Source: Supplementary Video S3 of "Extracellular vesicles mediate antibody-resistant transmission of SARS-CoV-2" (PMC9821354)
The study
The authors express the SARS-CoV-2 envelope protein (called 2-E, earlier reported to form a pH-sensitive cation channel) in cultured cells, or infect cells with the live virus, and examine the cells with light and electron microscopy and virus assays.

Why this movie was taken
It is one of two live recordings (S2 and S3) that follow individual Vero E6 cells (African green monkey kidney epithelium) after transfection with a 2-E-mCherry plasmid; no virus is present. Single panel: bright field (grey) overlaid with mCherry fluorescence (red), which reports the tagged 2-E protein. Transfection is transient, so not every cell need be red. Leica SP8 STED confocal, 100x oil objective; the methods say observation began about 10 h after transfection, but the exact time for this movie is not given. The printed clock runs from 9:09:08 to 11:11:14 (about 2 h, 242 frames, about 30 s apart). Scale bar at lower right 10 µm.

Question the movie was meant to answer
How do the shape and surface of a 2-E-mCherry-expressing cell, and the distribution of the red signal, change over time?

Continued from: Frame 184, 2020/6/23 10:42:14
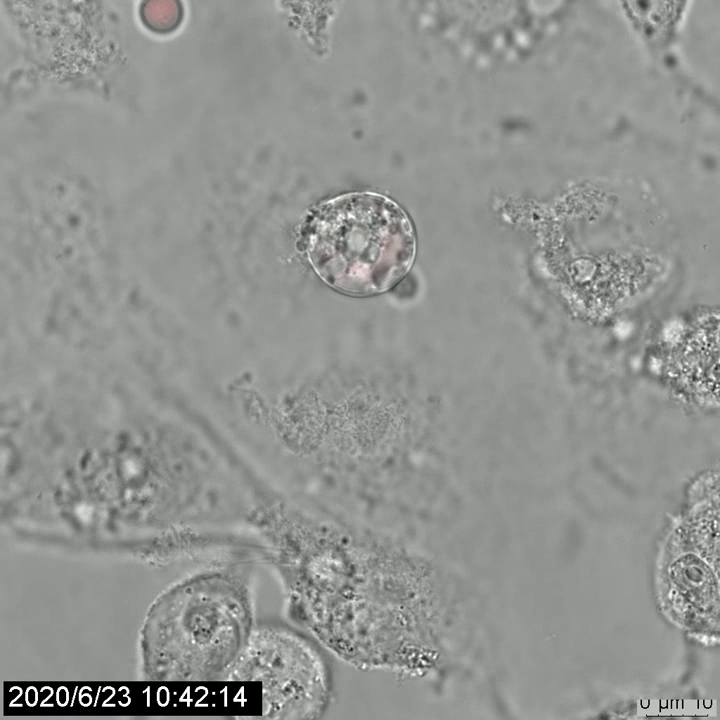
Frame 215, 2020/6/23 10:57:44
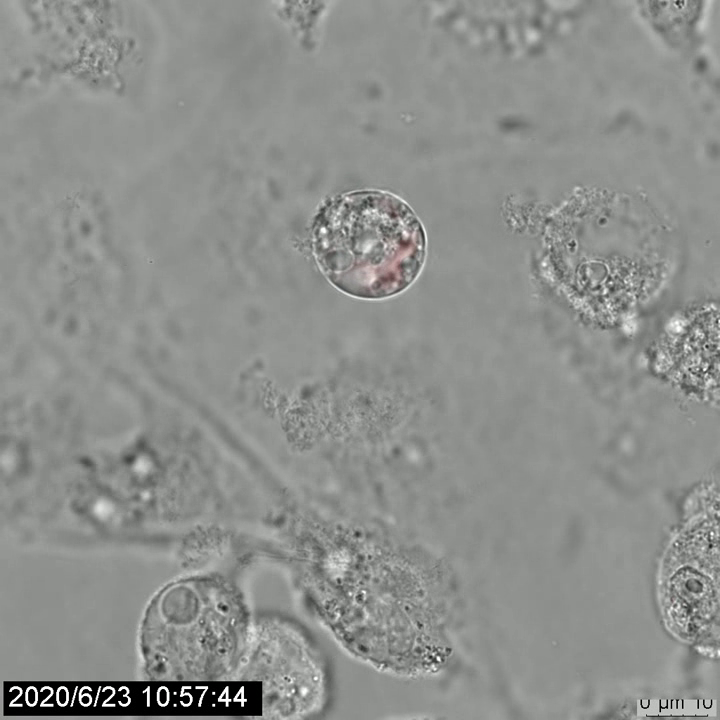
The expressing cell has settled into a rounded state, still about 17–18 µm across, with its outline intact and no renewed labelled blebs, while its interior keeps reorganising. The 2-E-mCherry-rich cytoplasm narrows into a branched band between label-poor compartments, the clearest now about 5 µm wide, so enlarging or shifting vacuoles are probably squeezing it.

At 10:57:14 the whole cell jumps about 1.4 µm within 30 s while its neighbours stay put, so it has probably rolled or settled on a weak adhesion. In the same step the small bleb vanishes and the band brightens. The jump could have torn the bleb loose or turned it out of the section, and exposing another section would explain the brightening, which is too quick for new synthesis. The band reaches only about a third of the signal seen before the dimming near 10:25, so quenching, bleaching or slow leakage remains possible. The detached vesicle drifts out of view by 10:49:44, so it no longer serves as an imaging reference.

In the rounded unlabelled cell at the bottom edge, the round body seen since the cell came into view sharpens from about 10:52:44 into a smooth sphere as the granules around it move away. It stays about 6 µm wide, so it is probably the same vacuole in better view rather than a swelling one, though a shrunken nucleus is possible.

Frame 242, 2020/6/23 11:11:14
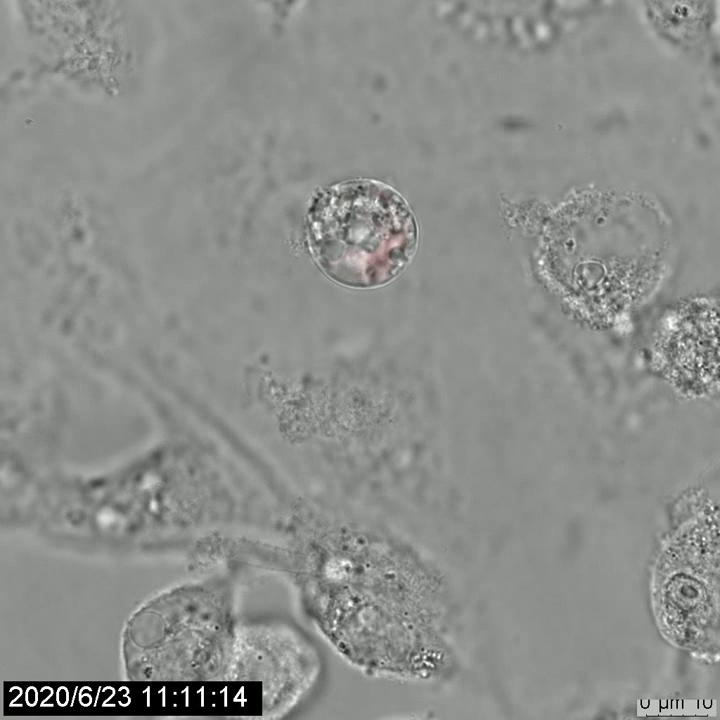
The expressing cell stays intact and rounded at about 17 µm, so blebbing remains arrested to the end of this record. Its 2-E-mCherry stays in the branched band between label-poor compartments and fades only slightly, so nothing shows leakage in these minutes. It is still near a third of its level before the dimming around 10:25, so the earlier loss was not fully reversed and its cause stays open. The pale vacuole beside the band loses contrast, probably by leaving the focal plane. The cell drifts about 2 µm while nearby flat cells stay put, consistent with weak adhesion.

The clearest change is in the unlabelled cell at the bottom edge. Its rounded top slopes into a tapered shoulder, still attached by a stalk to the cell bridge above, while its opposite side bulges outward by 2–3 µm. Its vacuole travels about 6 µm toward that side, fairly steadily, and stays near 6 µm wide, so it moves without swelling. Cortical tension against the anchored stalk probably reshapes the cell and carries the vacuole along; rolling could contribute. Its membrane shows no rupture.

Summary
In other work, 2-E is a membrane protein of the ER-Golgi system that can conduct cations and gathers in the intermediate compartment of Vero E6 cells [PMC10112968]. A flat epithelial cell relies on its actomyosin cortex and volume control to hold its shape, and the 2-E-mCherry-expressing cell had already lost that shape by 9:09. Its body looked about 14 µm wide and carried labelled blebs up to 8–9 µm, probably where membrane had separated from cortex. From 9:22 to 9:42, blebs moved out on thin necks, one on a beaded tether about 14 µm long. One bleb broke free at 9:51–9:53 and stayed intact as a vesicle. The tethered bleb was stretched against a neighbour, retracted from about 10:00, and fused back into the body by 10:18–10:26, probably with two smaller blebs. The cell then became a smooth 17–18 µm sphere filled with label-poor compartments, probably vacuoles, and stayed intact until 11:11. Retraction and rounding suggest membrane or cortical tension. Some cells without visible label also had domes, vacuoles or rounded shapes.

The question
Partly answered. The expressing cell changes from a rounded, multi-blebbed form (9:09:08, 9:20:38), through tethering (9:42:38) and shedding (9:53:09), to a smooth sphere after bleb fusion (10:26:44, 11:11:14). 2-E-mCherry starts mottled in the body and even in the blebs. It narrows to a crescent at 10:26:44 and a branched band by 11:11:14. Its intensity drops around 10:25–10:29 in cell and free vesicle together; the vesicle recovers at least half, the cell only about a third, so imaging explains part of the fall and real loss is not excluded. The movie misses the onset of rounding and follows one expressing cell with no mCherry-only control. Companion recordings (S1, S2) show other 2-E-mCherry cells rounding or carrying evenly labelled, tethered blebs, but they are not controls either. The movie therefore cannot show that 2-E caused these changes, how the cell is dying, or whether channel activity matters.

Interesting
1. Blebs fill evenly with 2-E-mCherry, and later the signal occupies gaps between organelles. This could mean freed mCherry or dense small vesicles rather than normal ER-Golgi 2-E. I am fairly confident of the pattern, which recurs in S2, but not the cause. Test by anti-E staining, mCherry immunoblot, FRAP and immuno-EM.

2. Blebs have opposite fates: one seals and leaves, while another returns after tethering. The final sphere holds about as much as the body at its widest section (16 µm) plus the blebs it took back, so the cell need not have swollen. Shedding is clear and re-fusion very likely; the volume balance is rough because the focus drifted. Test with membrane dye, photoactivation across the tether and 3D volume imaging.

3. Unlabelled neighbours look injured too: one carries a dome about 22 µm wide, whose rim comes and goes with focus and which was probably there from the start, and rounded cells with a large vacuole move in at the bottom edge. Undetected 2-E, transfection stress, light damage or signals from dying cells could explain this. Their abnormal shapes are clear, but whether they worsen here, and why, is open. Test with mock, mCherry-only, channel-dead 2-E and unilluminated controls, plus anti-E staining.

